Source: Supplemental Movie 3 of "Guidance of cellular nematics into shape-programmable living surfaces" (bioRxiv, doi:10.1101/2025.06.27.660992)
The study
The authors grow confluent sheets of elongated NIH-3T3 mouse fibroblasts on soft elastomer (about 3 kPa) coated with fibronectin and fluorescent tracers. They study how cell alignment, and the topological defects where alignment is locally lost (+1/2 and -1/2 types), relate to cellular forces and tissue shape.

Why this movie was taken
Blebbistatin, an inhibitor of myosin II, was used to lower cell contractility before sheets were detached with collagenase in other experiments. This movie concerns the Blebbistatin step, in an unconfined (non-micropatterned) monolayer on the soft substrate. Single phase-contrast panel with no fluorescent marker; defects are not marked in the frames. The printed clock runs from 0 to 19 min over 39 frames (about 30 s per frame if evenly spaced). The exact moment of drug addition relative to 0 min is not stated. Scale bar 100 µm.

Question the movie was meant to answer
Does the monolayer change after Blebbistatin treatment, and if cells move, where, in which direction and when?

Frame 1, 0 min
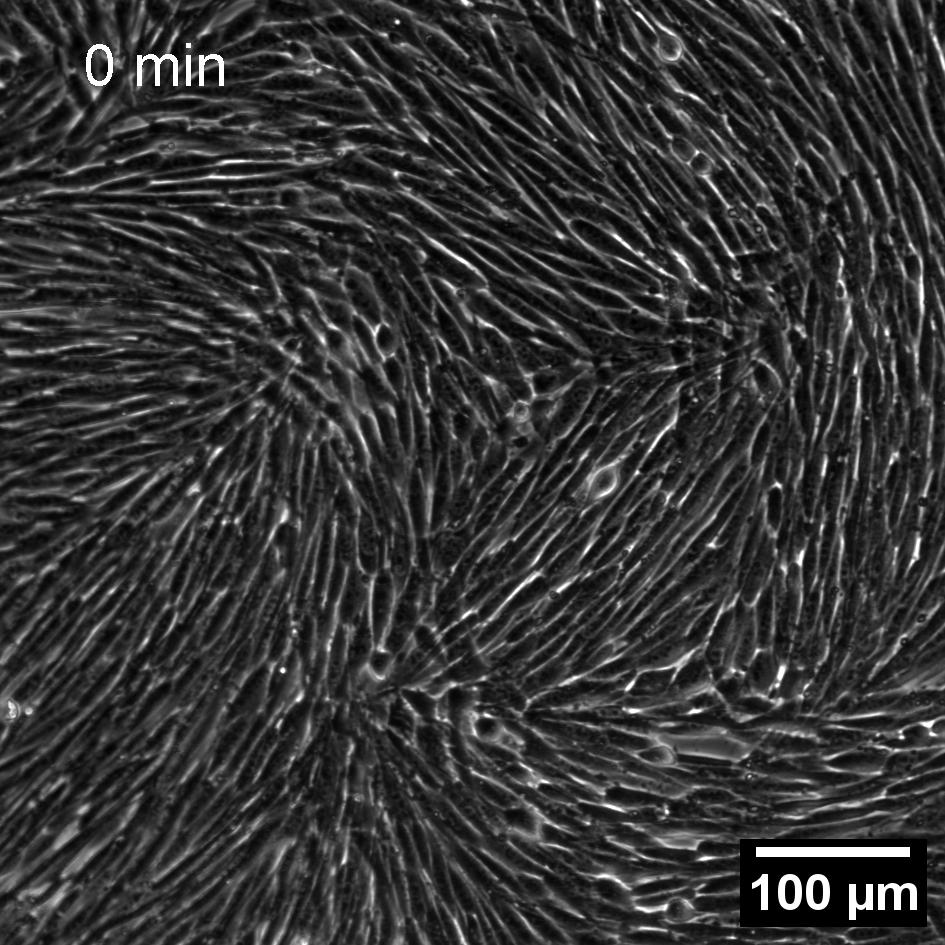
These NIH-3T3 fibroblasts form a confluent sheet in which crowding and elongated shape make neighbours line up, giving nematic order without any imposed pattern. In fibroblasts generally, myosin II pulls on actin stress fibres, and focal adhesions pass that tension to the fibronectin-coated substrate while cell-cell contacts pass it to neighbours. On a gel of about 3 kPa, the sheet probably holds a balance between its own contraction and the stretched elastomer. Blebbistatin blocks myosin II force production, so the movie tests whether removing that pull makes the sheet relax, and whether cells shift more where alignment breaks down.

At 0 min the sheet is intact and well ordered: spindle-shaped cells, outlined by phase-bright borders, lie side by side in domains spanning hundreds of micrometres. Domains meet at disordered spots. In the close-up, cells converge from two oblique directions onto a compact core while cells beyond it run across their path, a comet-like arrangement suggesting a +1/2 defect; a similar one lies across the sheet. Cells in these cores are shorter, less aligned and harder to resolve, perhaps crowded or overlapping. A few rounded cells may be dividing or loosely attached. One frame cannot reveal tension, or whether the drug is already acting.

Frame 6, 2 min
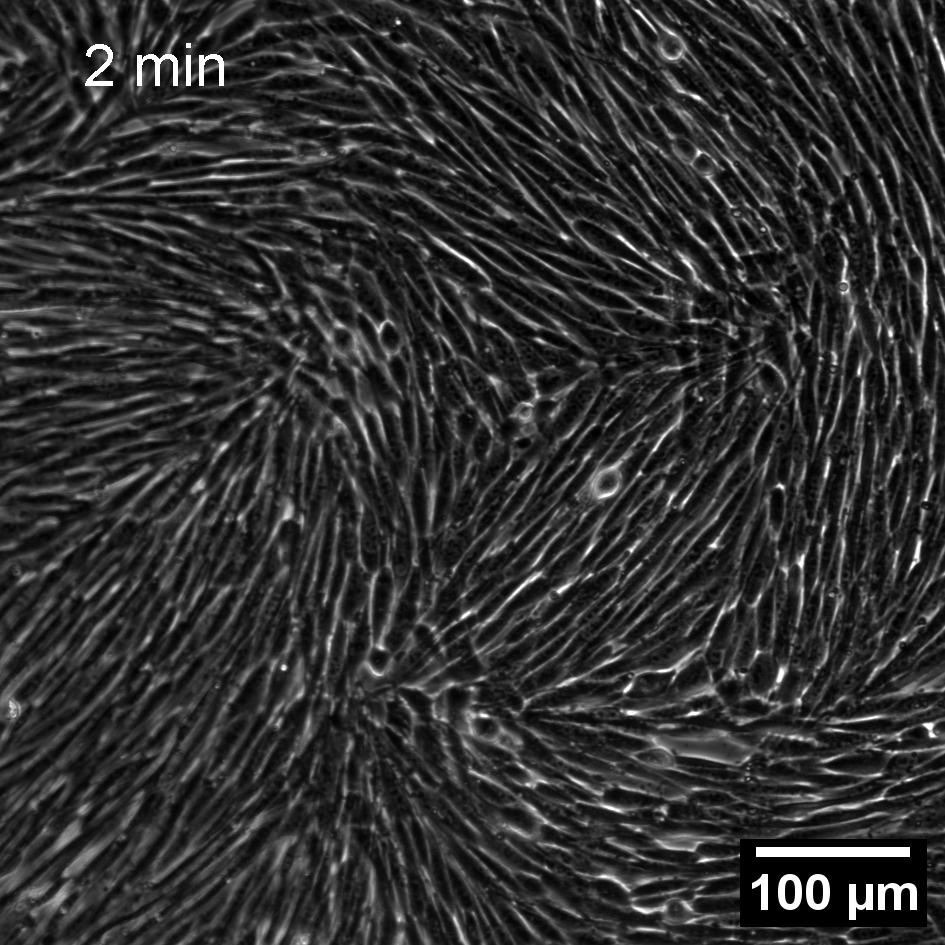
The sheet is already relaxing around its comet-like cores, so myosin II pull is probably falling from the start of the clock or just before it. Over these first 2.5 min, cells at the two similarly oriented cores move about 4 µm from the converging "tail" toward the cells lying across their path. Their speed rises from roughly 1 to nearly 2 µm/min after the first half minute. A third core, with its tail facing the opposite way, moves 2-3 µm toward its own head, and cells between the cores follow the first pair by about 2 µm. The top and lower-left margins stay within about 1 µm. Such opposed, uneven motion cannot be stage drift. It fits elastic recoil of gel and sheet, although coordinated crawling is also possible.

The ordered domains keep their orientation and no gaps open, so cell-cell and cell-substrate contacts hold. The cell lying in the oblique domain behind one core becomes rounder, perhaps for division or because its attachment loosens. A round-bodied cell near the top margin keeps its tapered tail.

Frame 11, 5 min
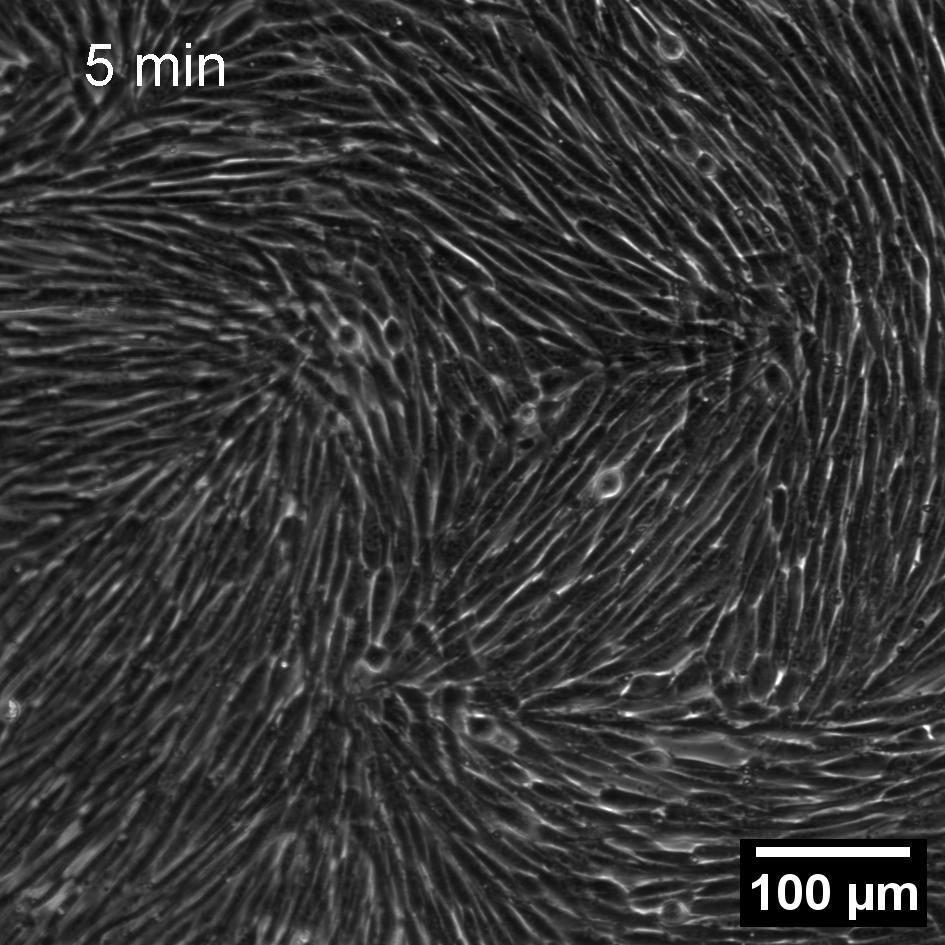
The sheet keeps deforming around its comet-like cores at an almost unchanged pace, which fits an elastic relaxation as myosin II pull falls. Over 2.5 min, cells at the two similarly oriented cores move another 4 µm or so from tail toward head. The oppositely oriented core shifts about 3 µm toward its own head, slightly faster than before. Cells between the cores again move about 2-3 µm, and those ahead of the close-up core slide about 2 µm right out to the nearby margin, while the top and lower-left margins barely move. The field is thus one smooth deformation centred on the cores.

Contractile cell sheets flow toward the tail at a +1/2 core (shown for myoblasts, PMC10019763), so the same pull should strain a soft gel in that direction. Releasing it should let gel and cells recoil toward the head, as seen here. Coordinated crawling remains possible without substrate displacement data.

Alignment holds, no gaps open, and the rounded cell in the oblique domain has not divided. The sudden, field-wide loss of contrast by 5 min is probably optical, so it is not evidence of cell flattening.

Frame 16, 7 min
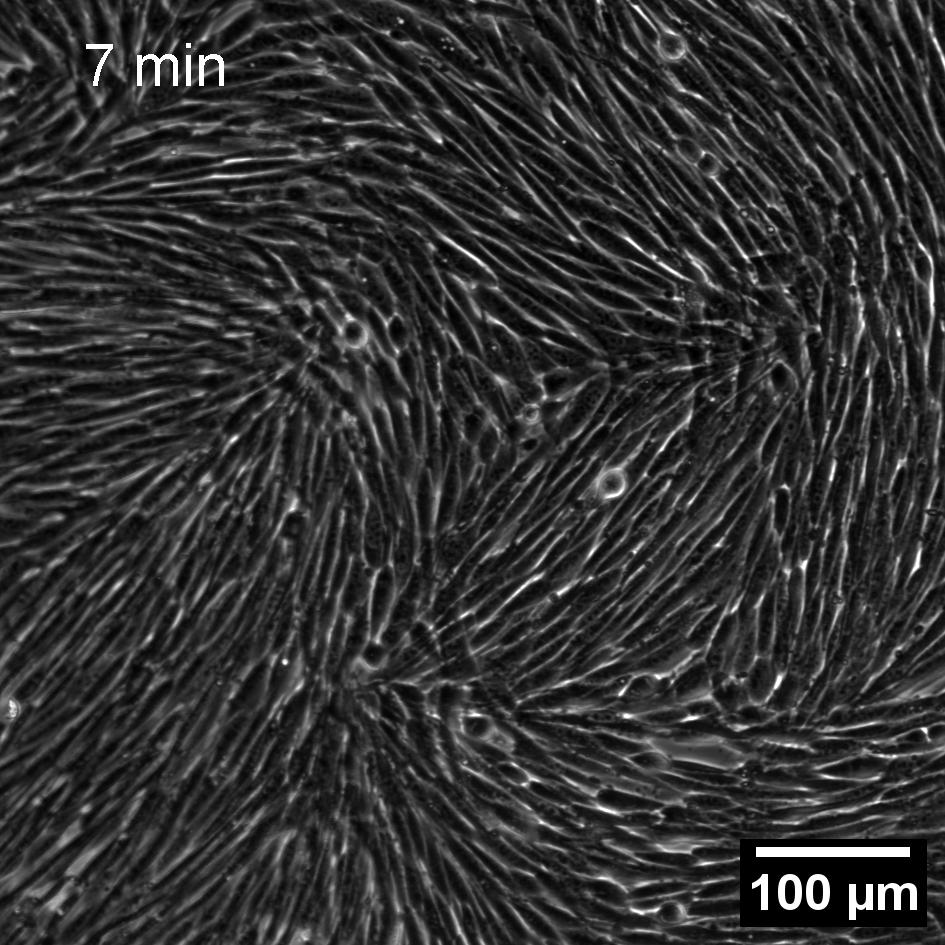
The sheet keeps relaxing around its comet-like cores at its highest pace so far, so tension is probably still being lost. Over about 2.5 min, cells at the two similarly oriented cores move another 4-5 µm from tail toward head, while those at the oppositely oriented core move about 2.5-3 µm toward their own head. This slight rise over an almost steady pace is expected if Blebbistatin progressively disables myosin II and the stretched gel recoils. Cells at the top and lower-left margins barely move.

Fibroblasts between the two similarly oriented cores keep shifting about 2-3 µm in the same direction. They are probably carried along through cell-cell contacts and the shared gel. Alignment persists and no gaps open, so cells are displaced with little exchange of neighbours.

Mitosis continues inside the moving sheet. A cell at the border between the oblique and lower domains shows two separating chromosome plates, as in anaphase, and a compact cell beside the tail of the other similarly oriented core shows a central plate, as in metaphase. One cell beside that core looks rounder, and the rounded cell in the oblique domain remains undivided.

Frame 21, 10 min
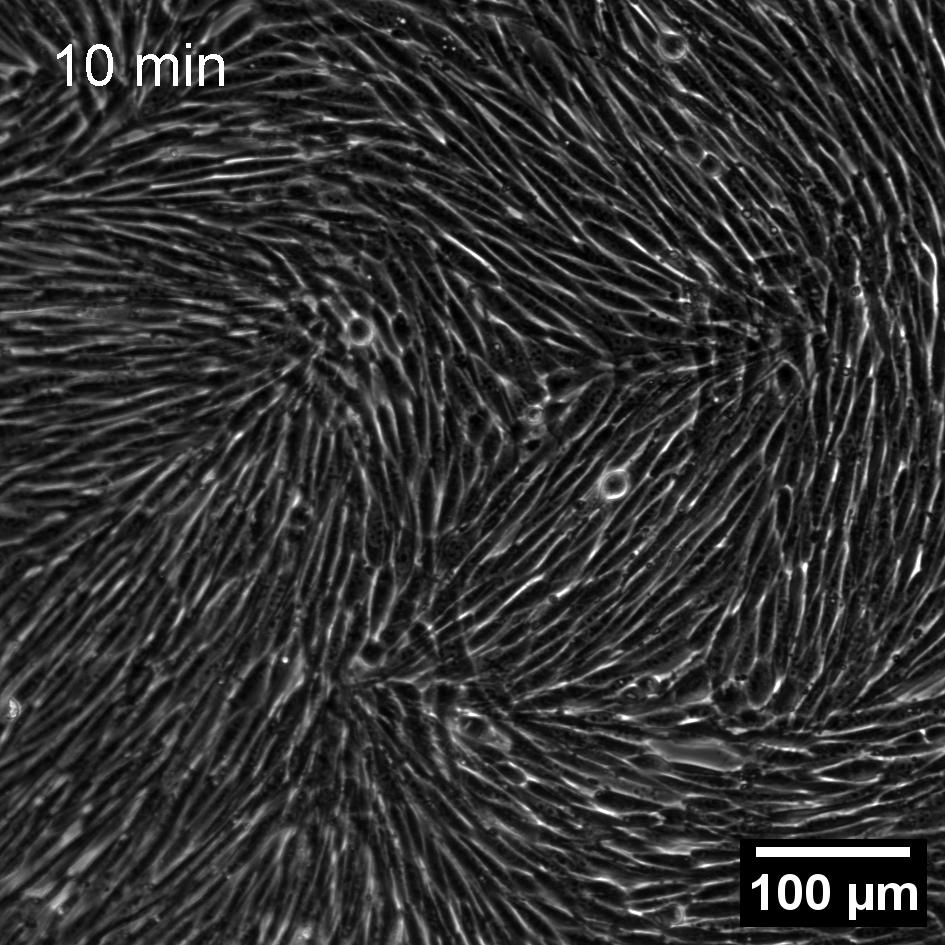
The sheet keeps recoiling around its comet-like cores with hardly any slowing, so it has probably not yet reached a new force balance. Over about 2.5 min, cells at the two similarly oriented cores move another 4 µm toward their heads, while those at the oppositely oriented core shift about 2 µm toward theirs. The motion is gradual, without a sudden jump, which fits progressive loss of myosin II pull better than rupture of adhesions or junctions.

Fibroblasts between the similarly oriented cores advance about 2-3 µm, and the rounded cell in the oblique domain about 2 µm. Because cores outrun the cells on either side, cells ahead of a core are squeezed together and those along its tail are stretched.

Cell division has not stopped. The anaphase cell at the border of the lower domain pinches inward, and so does the compact cell beside the core's tail. A cell near the oppositely oriented core shows a clear metaphase plate. Furrows in cells that are still dividing suggest that some myosin II force remains, since full inhibition suppresses furrow ingression in human epithelial cells (PMC5673306). Most cells stay spindle-shaped, and the rounded oblique cell remains undivided.

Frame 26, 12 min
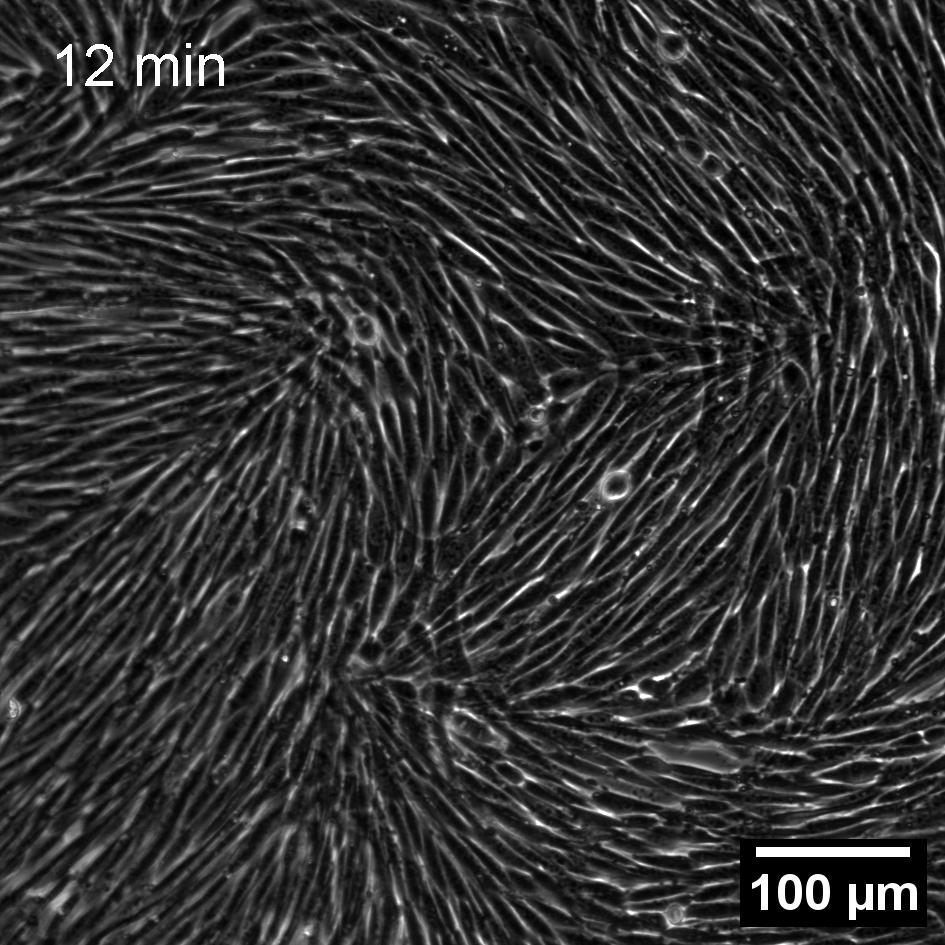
The sheet is still relaxing around its comet-like cores, but it is slowing a little, as expected if part of the stored elastic strain has been released and gel and cells are approaching a new, lower-tension balance. Over about 2.5 min, cells at the two similarly oriented cores move roughly 3-4 µm toward their heads, against about 4 µm before. The oppositely oriented core still shifts about 2 µm, and the rounded cell in the oblique domain only about 1 µm. Such small differences over one interval make the slowing tentative.

The rounded cell beside one core advances with the cells around it, so it is carried by the sheet and does not slip over it. Alignment and neighbours persist, and a smooth lens-shaped patch in the lower domain does not widen, so relaxation is not tearing the sheet there.

The dividing cell at the border of the lower domain and the one beside the core's tail each become two bodies with a phase-bright cleft between them. Near the oppositely oriented core, the metaphase plate splits into two that move apart, marking anaphase. Mitosis therefore proceeds despite the drug. Neither rounded cell has divided.

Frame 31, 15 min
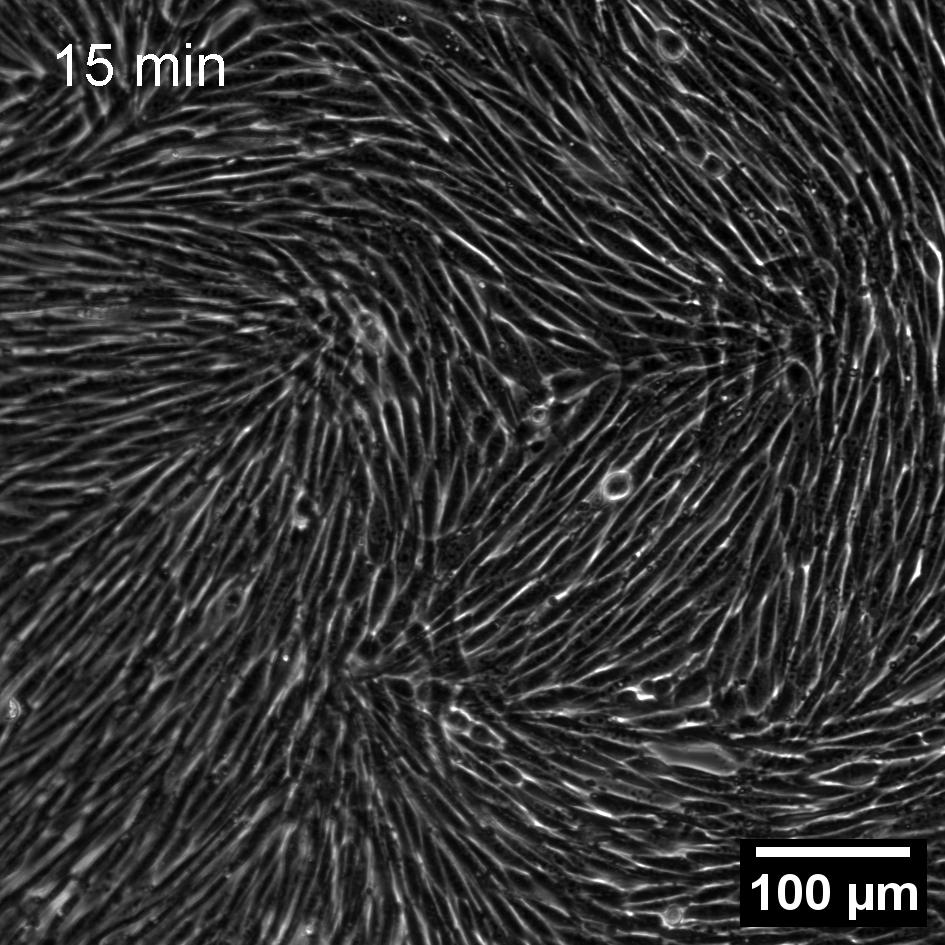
The sheet is still creeping toward a lower-tension balance, and the slowing suggested earlier now looks more convincing. Over about 2.5 min, cells at the two similarly oriented cores advance about 3 µm toward their heads, and fibroblasts between them about 1.5-2 µm. The oppositely oriented core still moves nearly 2 µm, and the rounded cell in the oblique domain about 1 µm. Probably most myosin-generated strain has already been released, leaving slow viscous relaxation of the cells or the last loss of contractility.

The clearest change is in dividing cells. Near the oppositely oriented core, the anaphase cell pinches between its two separated chromosome plates and becomes two compartments. The furrow closes within about 2 min, so cytokinesis can advance quickly here. Beside one core, the rounded cell shows a bar like a chromosome plate, then elongates along its neighbours and becomes lobed and less bright, probably entering anaphase and cytokinesis too. Cleavage at this stage suggests incomplete myosin II inhibition, or furrowing helped by adhesion to the substrate. Surrounding alignment persists, and the lens-shaped patch does not widen.

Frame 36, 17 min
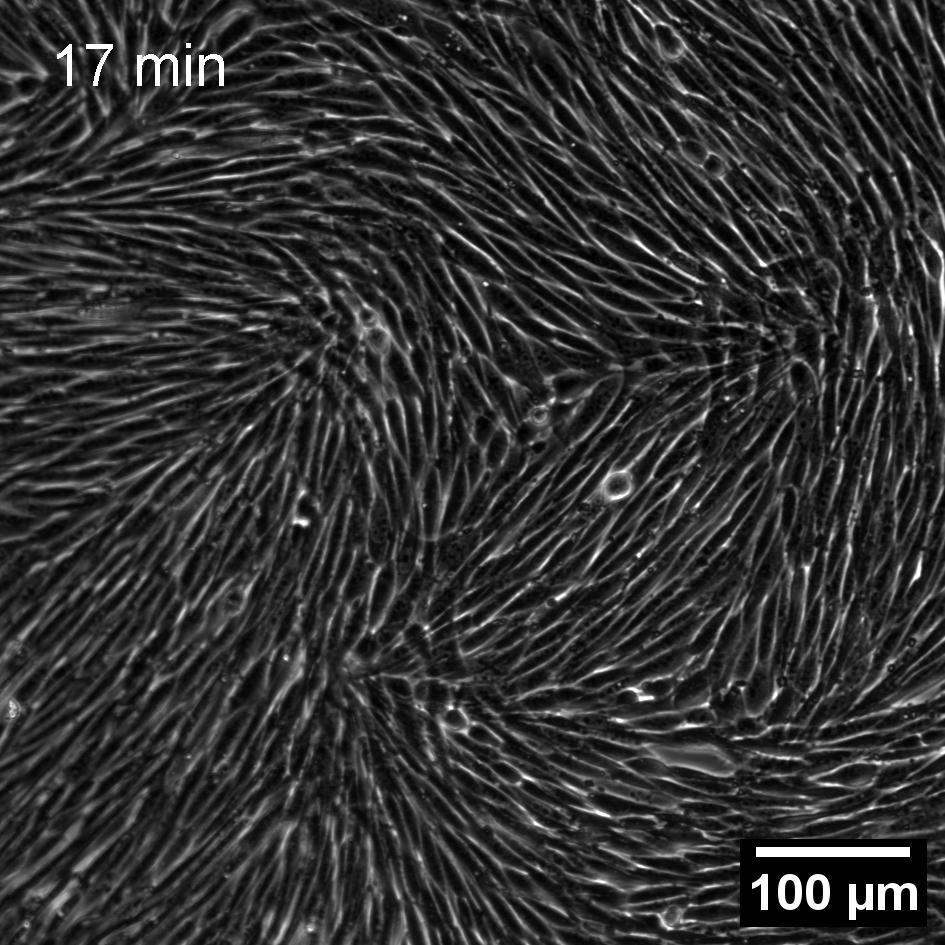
The sheet is nearing a lower-tension balance, but it still creeps around all its cores. Over about 2.5 min, cells at the two similarly oriented cores advance roughly 2.5 µm toward their heads, a little less than in the previous interval, and the oppositely oriented core almost 2 µm toward its own. Fibroblasts between the first two move about 1-1.5 µm, and the rounded cell in the oblique domain less than 1 µm. The motion keeps its earlier pattern while its speed falls, as expected for one relaxing strain field. Slow viscous yielding of cells, or the last loss of myosin II pull, could sustain it; local crawling is not excluded.

The divided cell near the opposite core now forms two well-outlined daughters with a bright gap between them. Beside the other core, the lobed cell has resolved into a smaller and a larger body, probably unequal-looking daughters still in contact. The round-bodied cell near the top margin elongates, as in early anaphase. Other human fibroblasts can also complete cytokinesis in a moderate blebbistatin dose, while some fail (PMC554097). Alignment and neighbours persist, and the lens-shaped patch does not widen.

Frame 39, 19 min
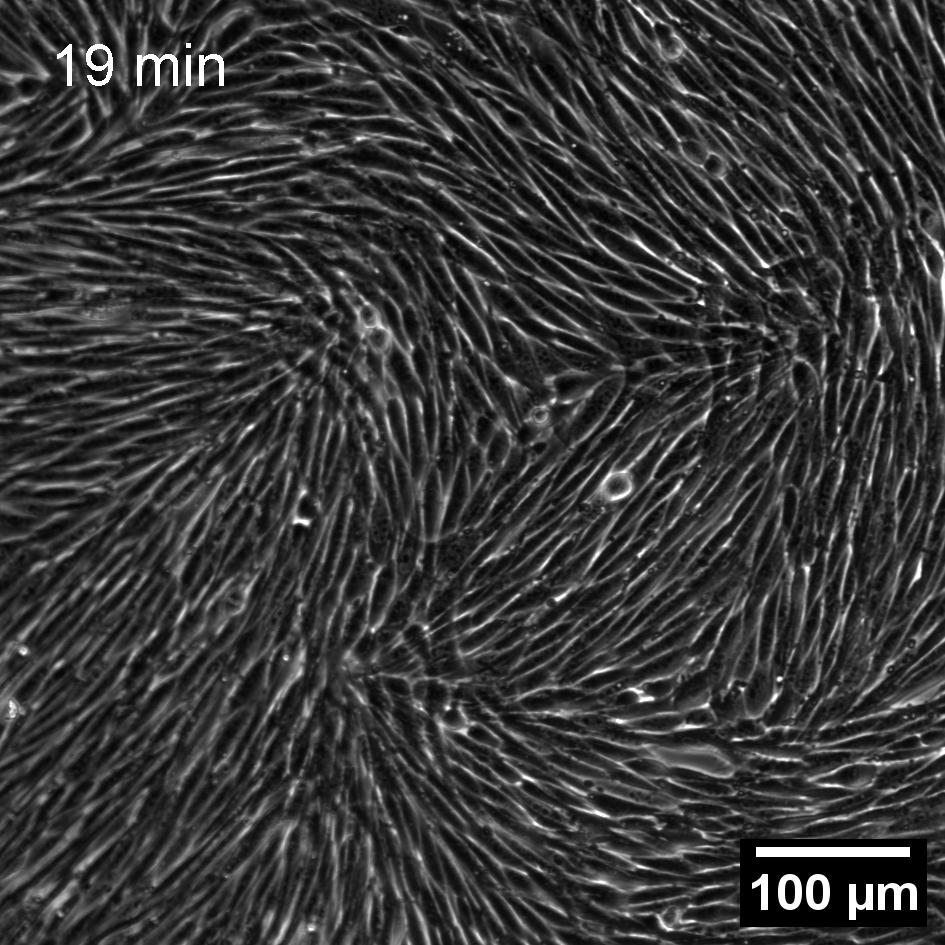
The sheet is near its lower-tension balance, with slow creep left at all three cores. Over this shorter interval of about 1.5 min, cells at the two similarly oriented cores advance about 1-1.3 µm toward their heads and the oppositely oriented core just under 1 µm, about half the peak rate. The cores are therefore still yielding slowly, so full equilibrium is not shown.

Beside one core, the lobed cell now shows two rounded outlines of more similar size with a bright boundary, most likely two daughters. Near the top margin, the elongated round-bodied cell acquires an inward notch at its middle, probably a new cleavage furrow late in the treatment. The two daughters near the opposite core stay separate.

Summed over the movie, cells shift about 25-28 µm from tail toward head at the two similarly oriented cores and about 15 µm at the opposite one, fastest near 5-7 min, with alignment intact and no tearing. This fits recoil as myosin II pull is lost. In the study's untreated sheet, cells shift only about 1 µm relative to one another in 10 min, so ordinary crawling is an unlikely cause. Continued division suggests that some contractility remains.

